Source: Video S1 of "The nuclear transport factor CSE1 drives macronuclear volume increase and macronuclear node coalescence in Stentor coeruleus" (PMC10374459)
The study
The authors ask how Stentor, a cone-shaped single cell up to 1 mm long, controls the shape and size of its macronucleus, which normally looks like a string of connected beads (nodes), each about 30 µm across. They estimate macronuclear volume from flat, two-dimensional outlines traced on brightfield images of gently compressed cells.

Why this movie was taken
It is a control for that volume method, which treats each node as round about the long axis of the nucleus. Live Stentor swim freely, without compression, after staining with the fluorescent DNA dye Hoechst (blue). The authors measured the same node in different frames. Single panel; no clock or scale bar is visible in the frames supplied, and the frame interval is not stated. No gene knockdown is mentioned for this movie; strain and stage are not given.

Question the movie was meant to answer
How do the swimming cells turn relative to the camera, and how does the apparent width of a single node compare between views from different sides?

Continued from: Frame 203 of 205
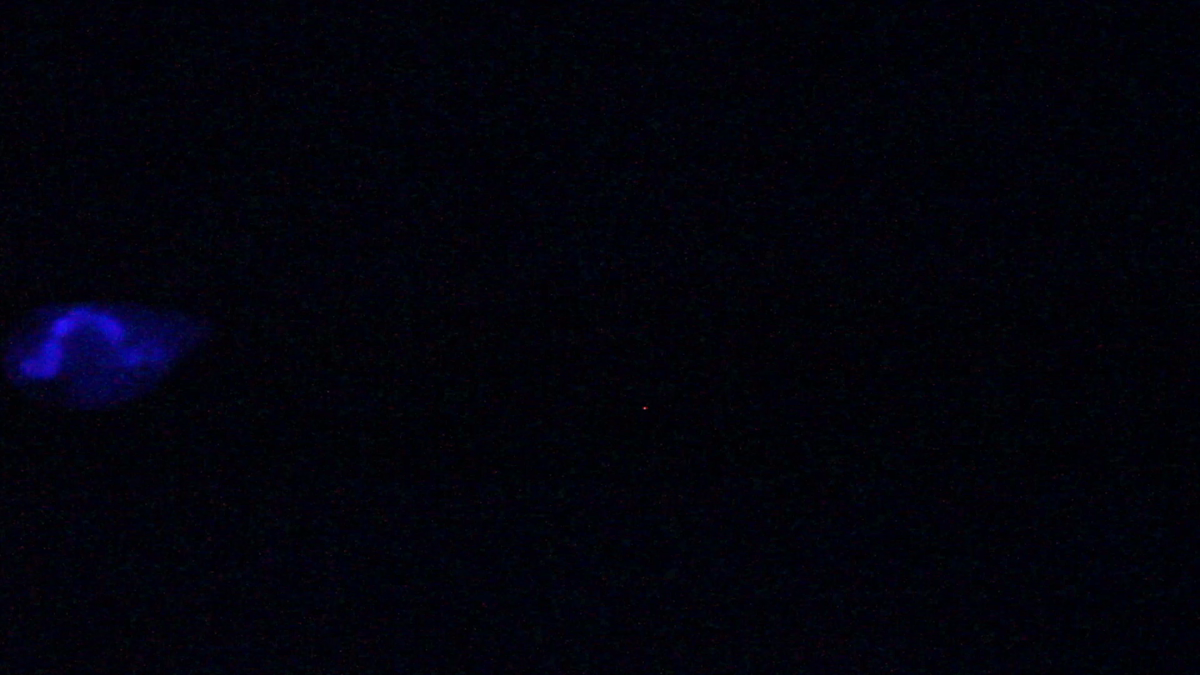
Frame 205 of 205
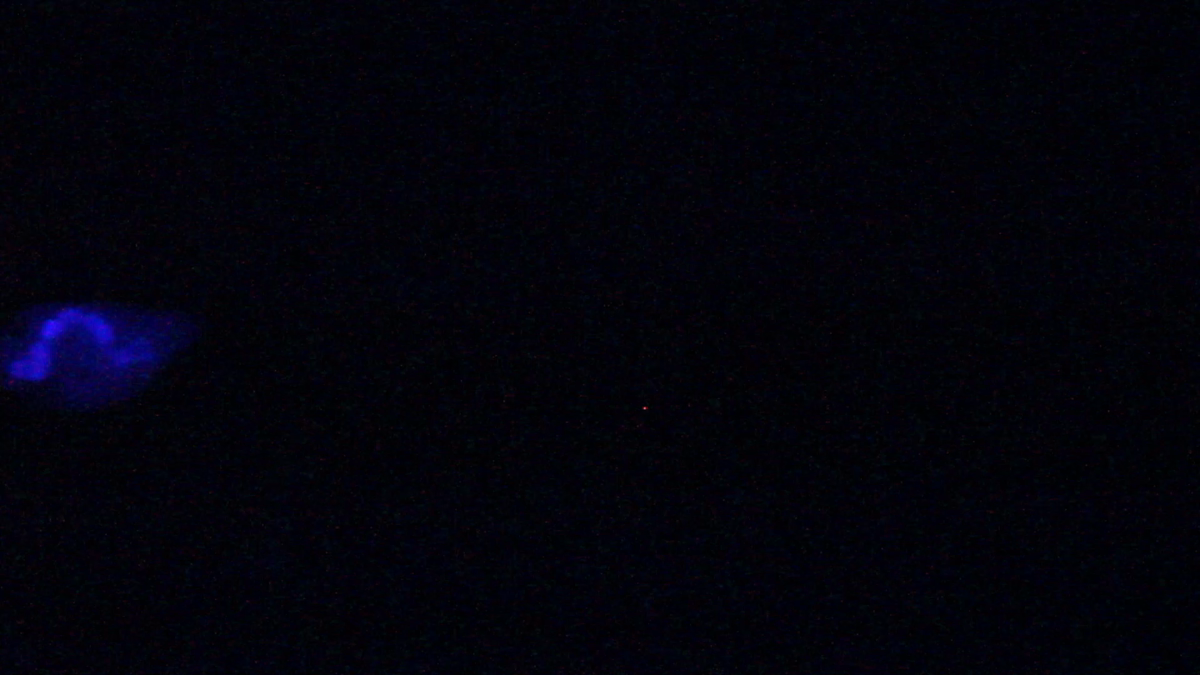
The cell simply swims on, broad end first, by about a twentieth of its length, and its macronucleus keeps the same arrangement. At roughly 156 frames per turn, two frames amount to only about 5° of roll, so neither a new view nor a measurable change in node width is expected. The arch, its shallow constrictions and the faint link to the rear nodes all persist; slightly clearer beads are within the flicker of focus. The front end is now partly outside the field, so its missing rim is not contraction.

Over the full turn from frame 1 to 157, the cell travelled a little over three body lengths along its path, at a pace that varied little. This steady roll probably reflects obliquely beating body cilia. The movie ends with the nuclear chain apparently stable and carried round by the cell. Node widths remain compatible with roundness, but blur prevents an exact test.

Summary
The Stentor swims broad end first, presumably driven by body cilia, and rolls steadily about its long axis while keeping the teardrop shape usual for free-swimming cells (PMC7017328). Its macronucleus, a Hoechst-marked chain of nodes, is carried round with the cell. At frame 1 the cell shows an anterior nuclear patch, a rear node and a round unstained space, probably the contractile vacuole. Roll brings the middle nodes into view as an arch from about frames 37 to 73. By frame 105 the arch lies almost edge-on as a row beneath one flank. The rear node meanwhile drifts the opposite way, so it is crossing the other side of the cell. The middle nodes then fade, probably onto the far side, while the vacuole (frame 129) and anterior patch (frame 157) return. Frame 157 closely repeats frame 1 after a little over three body lengths of travel, so one turn takes roughly 156 frames. The second turn rebuilds the arch by frames 193–205. Nodes appear, dim and seem to detach mainly through changing view and focus; the repeated pattern argues against remodelling.

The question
The movie answers this largely. The cell rolls in one direction through a full turn (frame 1 to frame 157) and about a third of another. Its axis swings about 50° one way by frame 83 and most of the way back by frame 157, one swing cycle per roll, as on a helical path seen from the side. The camera therefore sees several sides of the nucleus, such as the arch face-on at frame 55 and near profile at frame 105.

Apparent width changes little. The chain's typical thickness stays at about 8–9% of cell length in face-on and profile views alike. The tailmost node is the best single test: over half a turn (frames 65 to 143) its narrower dimension stays near 9% of cell length, varying by about 7% (SD) with no trend with roll. That supports roughly round nodes. Blur, saturation, overlap and the unknown tilt of each node's axis leave modest flattening possible. The bright anterior spot at frames 1–25 is a poor test because it is probably several nodes in line, and frames 37–60 are poor for the tailmost node, which is then blurred.

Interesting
1. The macronucleus returns to almost the same arrangement after one turn (frames 1 and 157; 47 and 203). The chain may be tethered to the cortex rather than drifting in cytoplasm. I am confident of the recurrence, but tethering is a guess. Elsewhere, tubulin knockdown often collapsed the Stentor macronucleus into two large nodes (PMC4019465), so microtubules are a candidate. Tracking nodes against labelled cortical rows, with and without cytoskeletal drugs, would test it.

2. The presumed contractile vacuole keeps a similar size whenever seen face-on, with no emptying seen. Its cycle may be longer than a turn, or emptying may have occurred while it was hidden. A separate, shallower dim hollow at the front (about frames 51–67) could be the oral pouch, which favours the vacuole reading, but confidence is still only moderate. Timed brightfield imaging of the same cell would settle both.

3. The vacuole and the sharp arch cross the cell in one direction. The tailmost node crosses that way while bright (about frames 97–175) and returns the other way while dimmer and blurred. If the sharper features lie nearest the camera and the image is not mirrored, this means counterclockwise roll seen from behind. It could reflect a fixed slant in ciliary beating. Confidence is moderate for this cell; many cells filmed with known optics and focal depth would test it.

